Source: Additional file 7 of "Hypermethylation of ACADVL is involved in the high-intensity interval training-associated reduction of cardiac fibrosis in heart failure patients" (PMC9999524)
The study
Heart failure patients did 36 sessions of high-intensity interval training (HIIT) on a bicycle ergometer over about 3-4 months. Blood serum was taken before and after the programme. Primary human cardiac fibroblasts from adult ventricles (a commercial source, passages 5-10) were cultured with 10% patient serum in place of 10% foetal bovine serum, and their behaviour, proteins and DNA methylation were examined.

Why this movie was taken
It belongs to the time-lapse cell migration assay, in which single-cell speed is estimated from serial images. Four greyscale panels in a 2 x 2 layout: the left two are labelled Pre-HIIT (serum taken before training), the right two Post-HIIT (serum taken after training). The images look like phase contrast, with no fluorescent marker evident. It is not stated whether the rows are different patients or different cells. No clock or scale bar is visible in the frames supplied; frame interval and scale are not given in the main text.

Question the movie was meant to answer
How do individual cardiac fibroblasts move and change shape in each serum, and does this differ between the two?

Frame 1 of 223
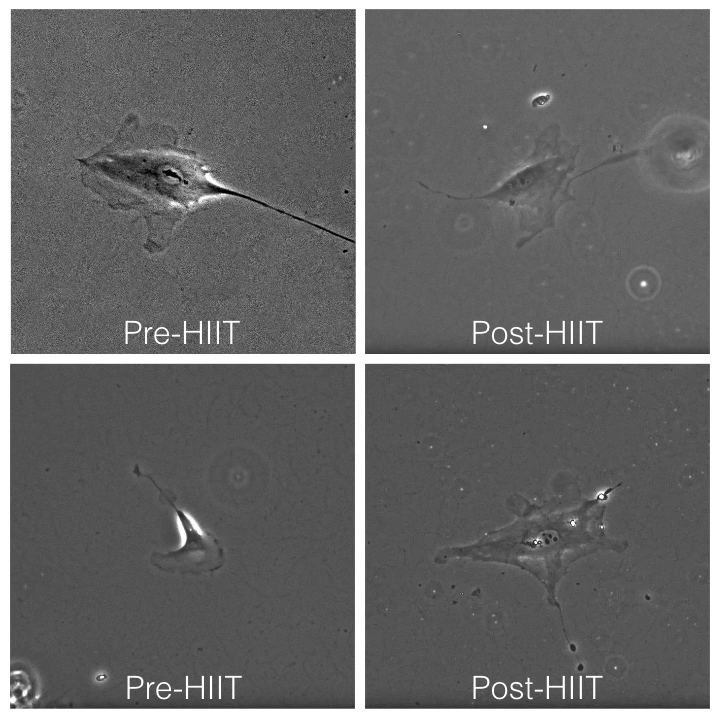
Each of these four adult cardiac fibroblasts is a crawling cell that must coordinate protrusion, adhesion and contraction. From other work, Rac- and Arp2/3-driven actin assembly pushes out thin lamellipodia, integrin adhesions grip the substrate, and RhoA-driven myosin II pulls the body forward and frees the rear. In the heart, such migration serves matrix upkeep and scar formation. Serum growth factors and lipids such as PDGF and LPA can tune these steps, so the experiment asks whether serum taken after training moves the cells differently.

All four cells are already attached and spread, but their polarity differs. The smaller pre-HIIT cell looks ready for directed crawling, with one broad fan opposite a thin tail; its bright halo suggests a thick, rounded-up body. The larger pre-HIIT cell trails a long, taut process out of view yet spreads thin lamellae on several sides, so its front is less settled. One post-HIIT cell is stretched between two slender processes with a broad lamella on its flank. The other is flat and multipolar, with several corners probably anchored by adhesions that pull against each other.

A single frame gives no speed, and these shape differences may reflect cell-to-cell variation rather than serum.

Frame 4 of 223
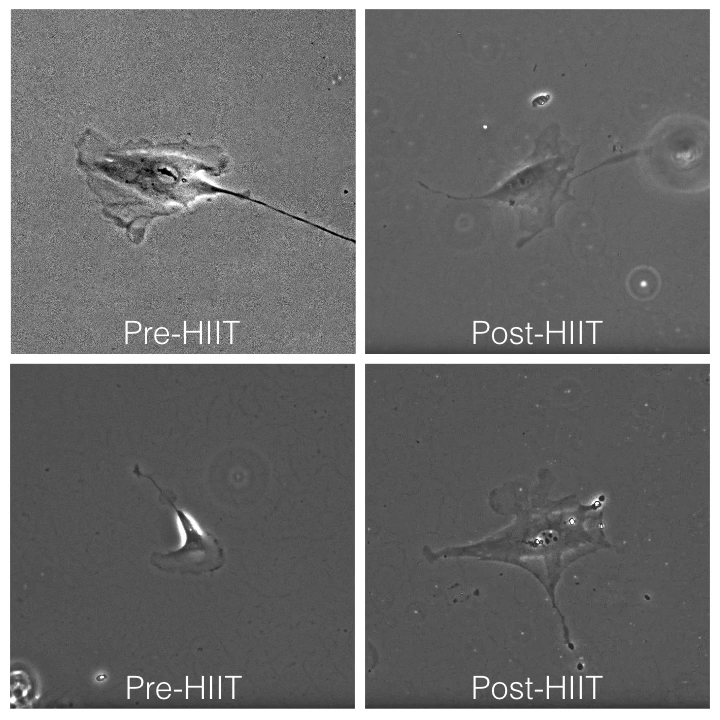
The larger pre-HIIT fibroblast is remodelling its edge faster than it moves its body. The pointed end opposite the tail has broadened into a lamellipodium, and a new lobe has spread beside the tail base, while the upper lamella and lower protrusion have partly drawn in or been reshaped. Local actin assembly is probably competing with retraction where adhesions fail to hold. The nucleus has barely shifted and the long tail stays taut, so the rear is probably still anchored.

The multipolar post-HIIT cell is also active: one arm has lengthened, the lobes on its upper flank have enlarged and shifted, and its lower process has thickened along the former thin strand, as its upper corner spike shortened. Competing fronts still leave its body in place.

The other two cells look identical, as do their backgrounds, so those panels may simply not have advanced; their stillness cannot be read as quiescence. With one active cell in each serum, no serum difference is evident yet.

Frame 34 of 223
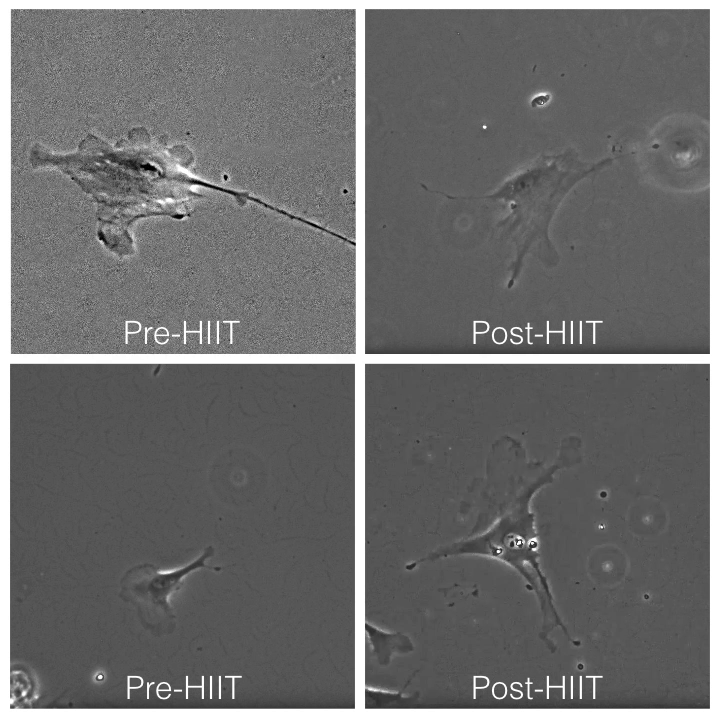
The smaller pre-HIIT fibroblast rebuilds its polarity while travelling. It first moves fan-first, stretching its old tail, then sends out two side arms and becomes briefly three-pointed. The old tail thins and withdraws, one arm becomes the new rear, and a fan spreads opposite it. Probably actin-driven fronts compete until myosin contraction breaks the weakest adhesions. Its halo fades as the body flattens.

The larger pre-HIIT cell advances only modestly away from its tail. Its side lobes repeatedly spread and collapse, while the leading end narrows into an arm; the persistent tail suggests slow rear release.

Both post-HIIT cells redistribute their anchors. One draws its flank lamella into a long third arm with little nuclear movement. The other withdraws its side corners and spreads upper lamellae, while its nucleus shifts toward the opposite long arm.

The two cells that looked still earlier were clearly motile, so that stillness was not quiescence. Behaviour varies within each serum, so no serum effect is evident.

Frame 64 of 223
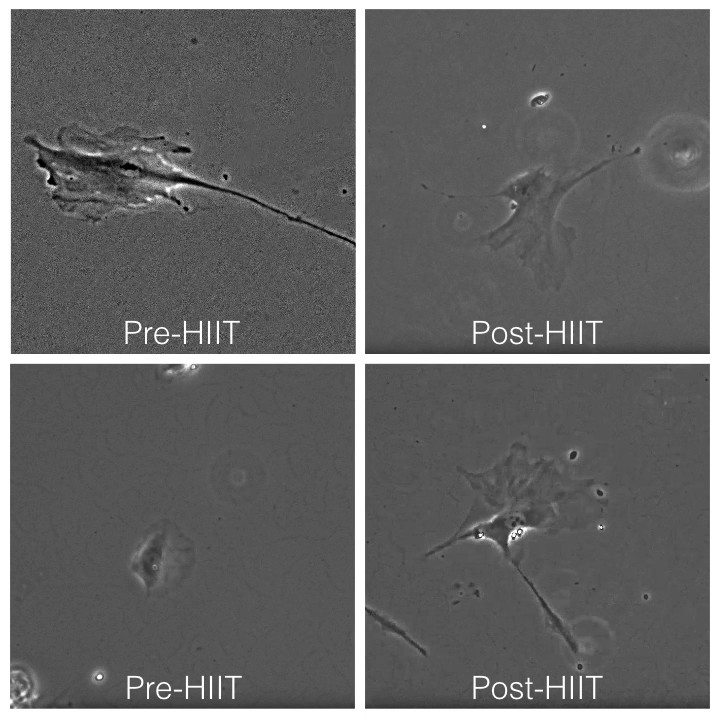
The smaller pre-HIIT fibroblast turns and doubles back. It draws in its tail, bends into a crescent, swings its fan around and ends compact, with a thin lamella on the side opposite its earlier front. Its body carries on a little further, then returns roughly half a cell length toward where it came from. Without a lasting rear, its protrusive machinery probably relocates easily, so a long path yields little net travel.

The larger pre-HIIT cell shoots its leading arm forward and out of view, then pulls it back, leaving dark, condensed tips at its edge where adhesions probably gave way. The nucleus creeps forward, and the tail stays in place as far as it can be followed.

The multipolar post-HIIT cell becomes more polarised. Its upper lobes collapse and re-form as one broad, ruffled lamella, and the lower arm thins into a taut tail. Its nucleus first finishes its sideways drift, then turns toward the lamella. The other post-HIIT cell spreads its third arm back into a wide lamella, while its nucleus barely moves.

Edges remodel more than bodies travel in both sera; no consistent serum difference appears.

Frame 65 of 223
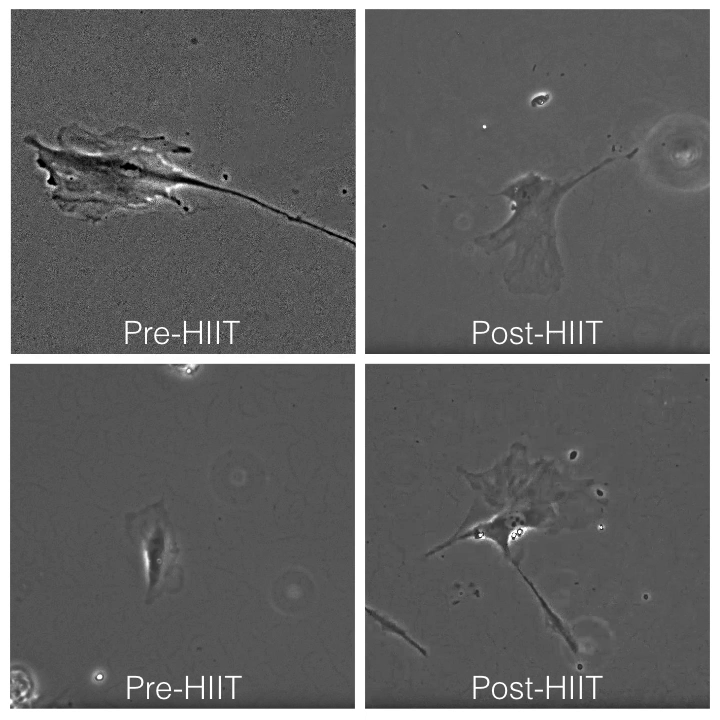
The smaller pre-HIIT fibroblast moves its front again within one imaging step. The wide lamella on its flank largely withdraws, leaving a small lobe near the lower end, while a new thin lamella spreads from the upper end. The body narrows into a spindle with a brighter halo along the opposite flank, probably thickened by actomyosin contraction. The body shifts little, which supports the earlier idea that a cell without a stable rear relocates its protrusions easily.

The post-HIIT cell with the flank lamella is simplifying its polarity. Its separate lobes fill in and merge into one smoother fan, the side lobe retracts, and the arm opposite thins. The fine process on the other side has been thinning throughout and can now barely be followed across its middle, although the stretch beside the cell and a dark bead on its path stay in line. It may be giving way, or may only have become too thin to resolve. The nucleus edges slightly toward the fan.

The other two panels hold the same image, so they permit no serum comparison.

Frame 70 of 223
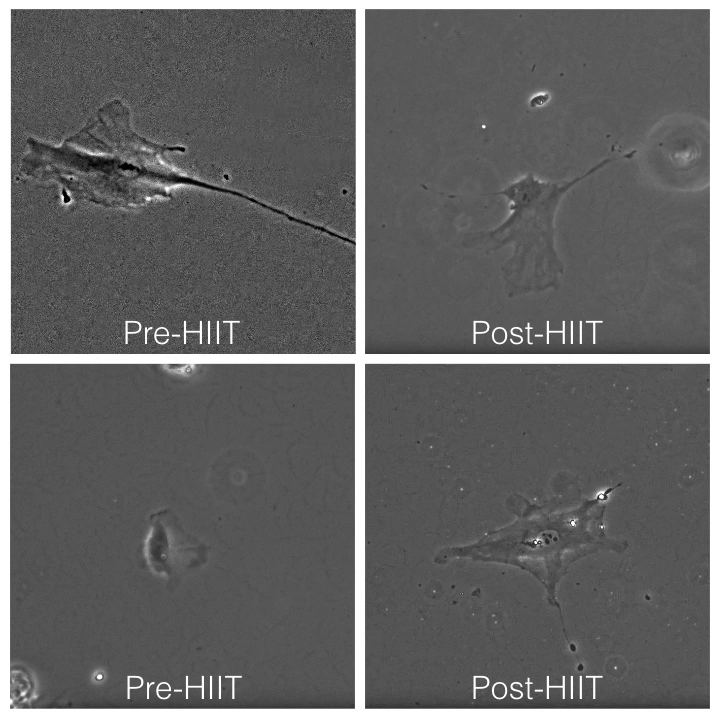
The smaller pre-HIIT fibroblast swings its polarity sideways again with little displacement. It withdraws its upper lamella and shortens from a spindle into a crescent, while a thin fan spreads from the concave flank. Actomyosin tension along the smooth convex edge probably holds that side as the rear while actin assembly drives the opposite edge.

The larger pre-HIIT cell pulls its side lobes into one peaked lamella and widens its narrow front. A dark fragment now lies outside the retracted lower edge, possibly torn from an adhesive tip; nucleus and tail stay in place.

The post-HIIT cell with the flank lamella extends its side lobe while its nucleus creeps slightly toward the fan. Its fine opposite process can no longer be followed across its middle, yet the stretch beside the cell still points at the bead, which has not moved. A snapped thread would probably recoil, so thinning beyond what phase contrast resolves is as likely as tearing.

The multipolar post-HIIT panel blanks, then returns to the very image it opened with, so its recording has restarted; this is not sudden respreading. No serum difference is evident.

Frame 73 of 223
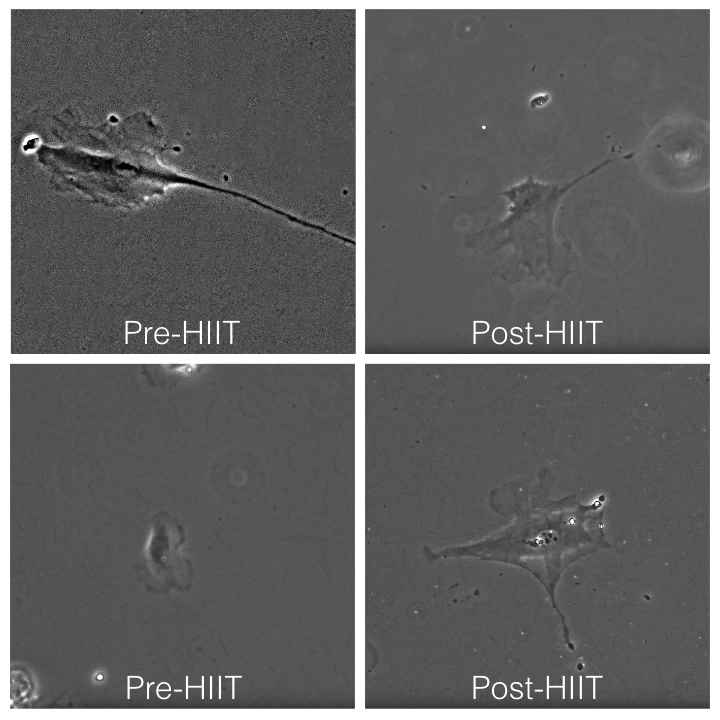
The larger pre-HIIT fibroblast reorganises its front without moving its body. In one step its peaked upper lamella flattens into broader, scalloped lobes, while the leading arm narrows to a point capped by a dark, bright-rimmed body, either a contracted tip or attached debris. Fronts are probably losing adhesion at some sites as actin assembly spreads membrane at others. Nucleus and taut tail hold. The dark fragment outside its lower edge has gone, so it was probably loosely attached or debris rather than a firm adhesive remnant.

The smaller pre-HIIT cell splits its single fan into two lobes with a notch between them, so two fronts now compete across one flank while the body stays put.

The post-HIIT cell with the flank lamella draws back its far edge, leaving it ragged, yet its nucleus slides toward the fan in its largest step so far, about a fifth of a nuclear length. The long-held fan is probably now pulling the body while its far edge gives way.

The multipolar cell repeats its opening remodelling, image for image, so it adds no new evidence about serum.

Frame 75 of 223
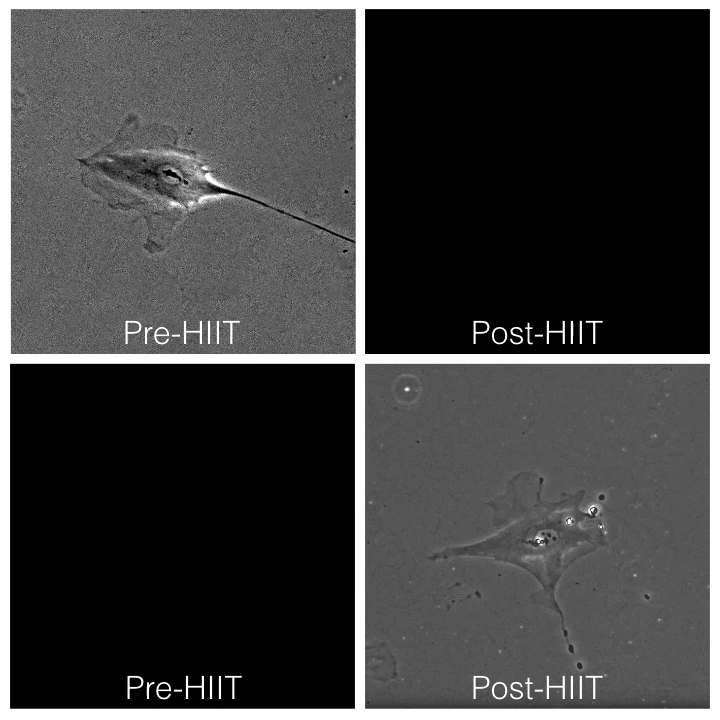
The larger pre-HIIT fibroblast has not snapped back to a broad, multi-lobed shape. It abruptly regains its opening outline, with the lower protrusion, upper lamella and pointed end opposite the tail, because its recording has restarted. That puts its last and first states side by side. Against background specks that stay put, its nucleus had advanced nearly two nuclear lengths from the tail, at an almost even pace, while the trailing process lengthened and its base thickened. The body was therefore pulled steadily forward as the tail paid out behind it. The far end of the tail lies out of view, so whether it stayed anchored is a guess, and the even pace gives no sign that it was holding the cell back.

The multipolar post-HIIT cell, still in its replay, gathers its upper lobes into one main lobe beside a dark spike. Its side arm shortens slightly, a small lamella spreads at the base of the lower process, and that process thins into a beaded strand. The nucleus barely moves.

The other two panels have gone blank because their recordings ended, which is not evidence of cell loss and allows no serum comparison.

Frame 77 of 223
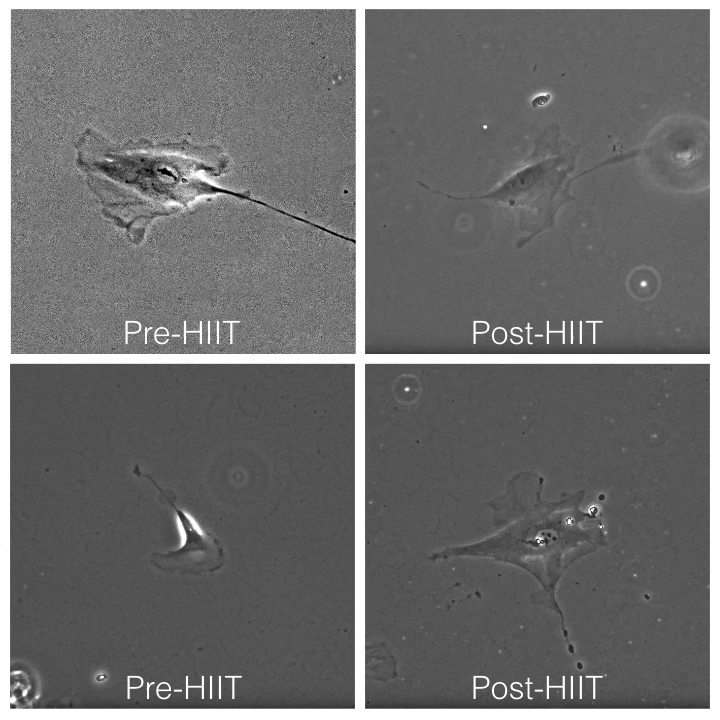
The fibroblasts have not respread or regrown tails: all four recordings are now replaying, so this interval adds no new behaviour. The two blank panels return with their cells in their opening forms, which confirms that those recordings had simply ended.

The smaller pre-HIIT cell is again polarised, with a broad fan opposite a thin tail. Set against its late, tailless crescent with two competing lobes, this shows that it lost a stable front-rear axis rather than strengthening one. The post-HIIT cell with the flank lamella is again stretched between two slender processes, probably anchors that share its contractile load.

The larger pre-HIIT cell repeats its first remodelling: its pointed end broadens and a lobe spreads beside the tail base, while the nucleus edges forward about a fifth of its length. The multipolar post-HIIT cell is unchanged.

The smaller pre-HIIT and flank-lamella post-HIIT panels change and restart together, but the other two do not, and nothing gives the time between images, so edge speeds cannot be compared between sera by eye.

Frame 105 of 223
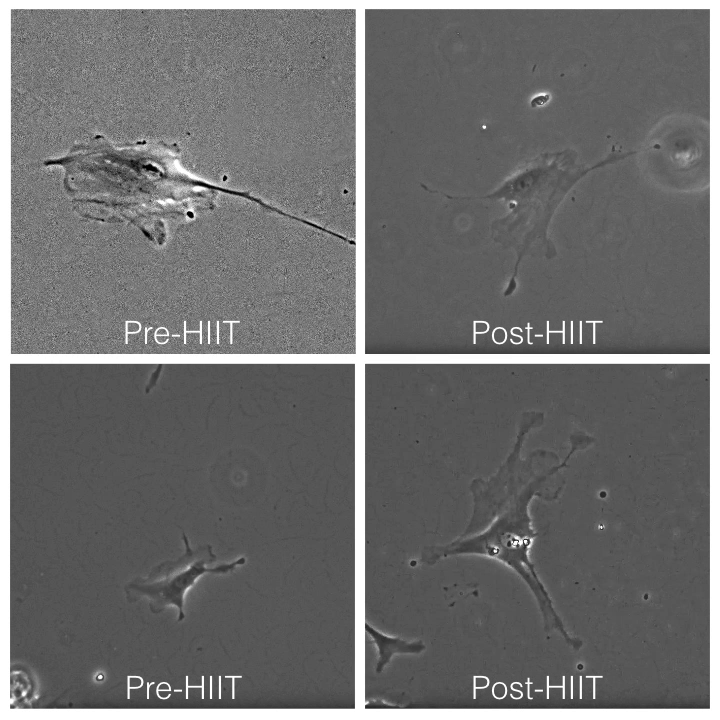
All four fibroblasts retrace the opening sequence described earlier, which supports a replay. This is a second look at the same events, with no new serum evidence, but it clarifies their order.

In the smaller pre-HIIT cell, the fan widens into opposing side arms while the old tail is still stretched, and only afterwards does the tail shorten to a spike. New protrusions therefore precede rear release; myosin tension across them probably helps break the old adhesions. The halo fades late, as the body flattens alongside a new fan.

The flank-lamella post-HIIT cell draws its ragged edge into a smooth concave arc between arms, as expected for contractile edges strung between adhesions. Its third arm then thins behind a dense tip.

The multipolar cell pulls in its corner, and refractile granules formerly there cluster near the nucleus, probably carried inward. Its beaded lower strand thickens into an arm.

The larger pre-HIIT cell condenses retracting lobes into dark beads, while its nucleus creeps forward from a persistent tail.

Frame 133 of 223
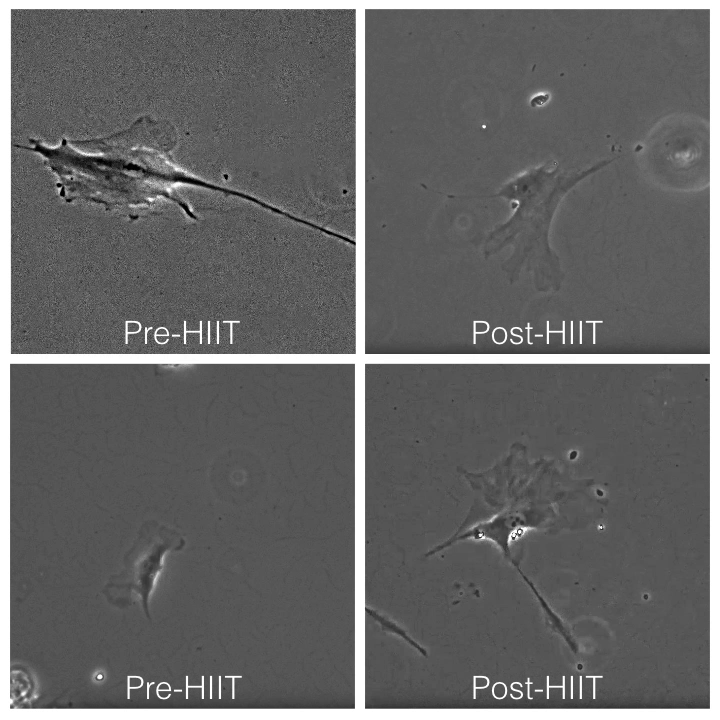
The replay continues to retrace the earlier events, so it adds no independent serum evidence, but it resolves how each fibroblast repolarises. The smaller pre-HIIT cell moves its front in steps: the side fan swings beneath the body as it curves into a crescent, a fan re-forms opposite the last arm, the cell becomes compact and flat, then ends as a spindle with lamella along one flank. Meanwhile its body carries on by nearly half a cell length and doubles back by about as much. Each collapse probably frees actin and Rac activity for the next front, so the cell covers ground without keeping a direction.

The larger pre-HIIT cell throws its arm forward quickly but draws it back more gradually, leaving dark condensed tips. Its nucleus has crept forward while the tail holds.

In the flank-lamella post-HIIT cell, the third arm first loses its dense tip, then widens into a fan, so a stalled, contracted arm can resume protrusion. In the multipolar cell, the lower arm thins while the upper lobes merge into one lamella; the nucleus finishes its sideways drift, then turns toward that lamella, consistent with a dominant front. A neighbouring fibroblast also narrows from three-pointed to spindle.

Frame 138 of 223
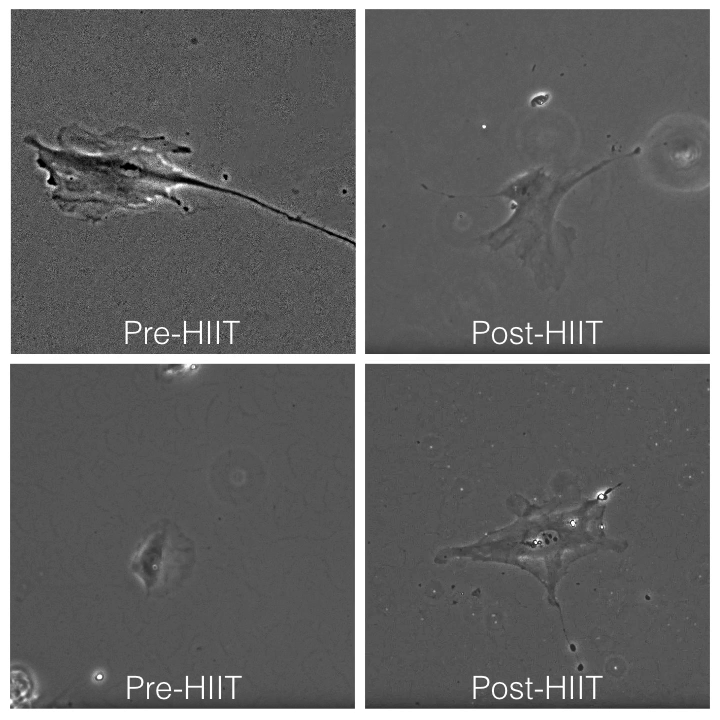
The multipolar post-HIIT fibroblast has converted anchored competition into one front-rear axis, as the restart of its panel shows by placing its last and first states side by side. From a flat, many-cornered shape it ended with one broad, ruffled lamella opposite a thickened tail. Against fixed background specks, its nucleus had moved nearly two nuclear lengths, obliquely between the remaining side arm and the lamella and away from the tail tip, which stayed near the same place. Tension along the side arm and then dominant actin-driven spreading probably pulled the body forward while the rear adhesion held. Its return to many corners is replay.

The other cells retrace earlier behaviour in one abrupt step. The smaller pre-HIIT cell loses its flank lobes and spreads a fan on the opposite side. The larger one withdraws its leading arm and breaks its rounded upper lamella into ragged lobes, its nucleus nearly still. The flank-lamella post-HIIT cell pushes a lobe through its concave edge, so protrusion can resume at a contractile border.

Long-held rear processes occur in both sera, so no serum effect is evident.

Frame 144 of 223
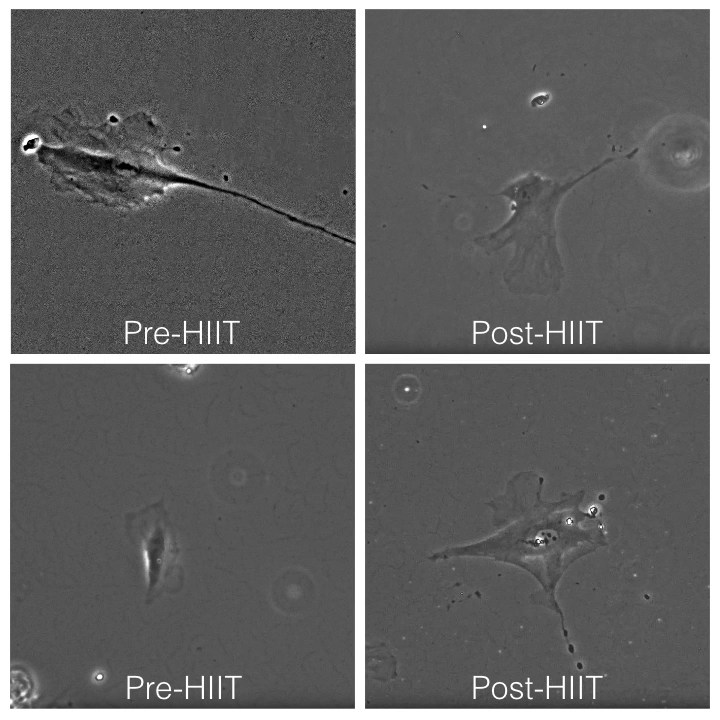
All four fibroblasts are still repeating earlier remodelling, so this interval clarifies mechanism but adds no independent serum evidence. The multipolar post-HIIT cell extends along an existing strand: cytoplasm thickens the lower process first, then the process becomes beaded again, while the beads near its tip stay in place. The strand therefore probably remains an adhesive track that the cell can re-enter. At the opposite corner the edge withdraws, leaving a dark bead outside, and a refractile granule moves inward as the upper lobes enlarge.

The larger pre-HIIT cell joins its ragged lobes into a peaked lamella, then scallops it as the leading arm narrows, with nucleus and tail held. The lower fragment disappears as dark bodies appear at the arm tip and upper edge, making loose debris more likely than contracted membrane.

The smaller pre-HIIT cell trades its flank fan for end lamellae. The flank-lamella post-HIIT cell merges lobes into one fan while its opposite arm thins; both bodies barely move.

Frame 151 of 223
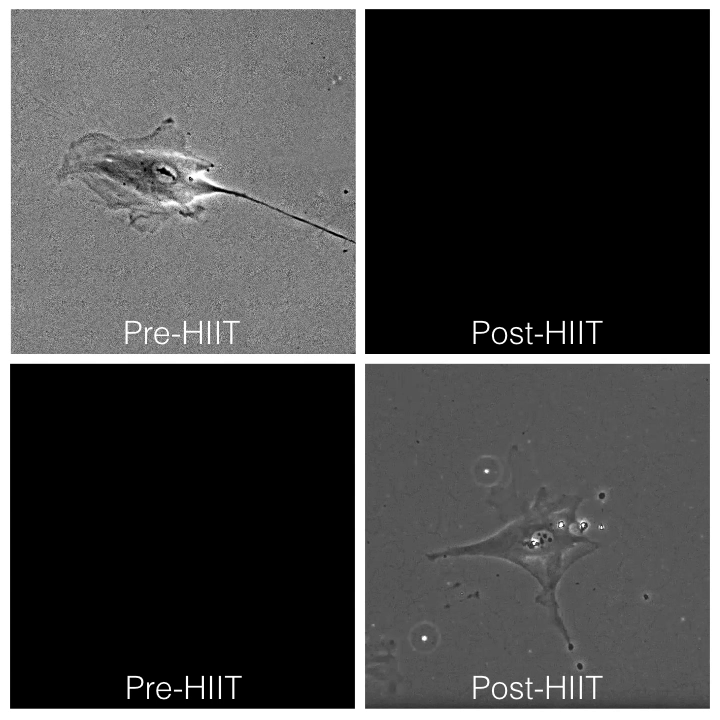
The larger pre-HIIT fibroblast spreads and withdraws lobes quickly while its nucleus advances only about a third of its own length, so most of these protrusions probably fail to form adhesions strong enough to pull the body. Its recording has restarted. The pointed front broadens into a lamella as a lobe spreads over the tail base, but that lobe then draws back to a dark tip, and the lower protrusion collapses into ruffles. The restart also shows that its flat body, with a clearly outlined nucleus, had ended as a narrow, dark core continuous with the tail, probably from cytoplasm gathering along one axis.

The multipolar post-HIIT cell loses most of its upper lobe while cytoplasm refills the lower beaded strand, and refractile granules move inward as the nearby corner withdraws.

The smaller pre-HIIT cell repeats its change from flank fan to two notched lobes, and the flank-lamella post-HIIT cell its ragged retraction, before both recordings end. As replay, none of this is new serum evidence.

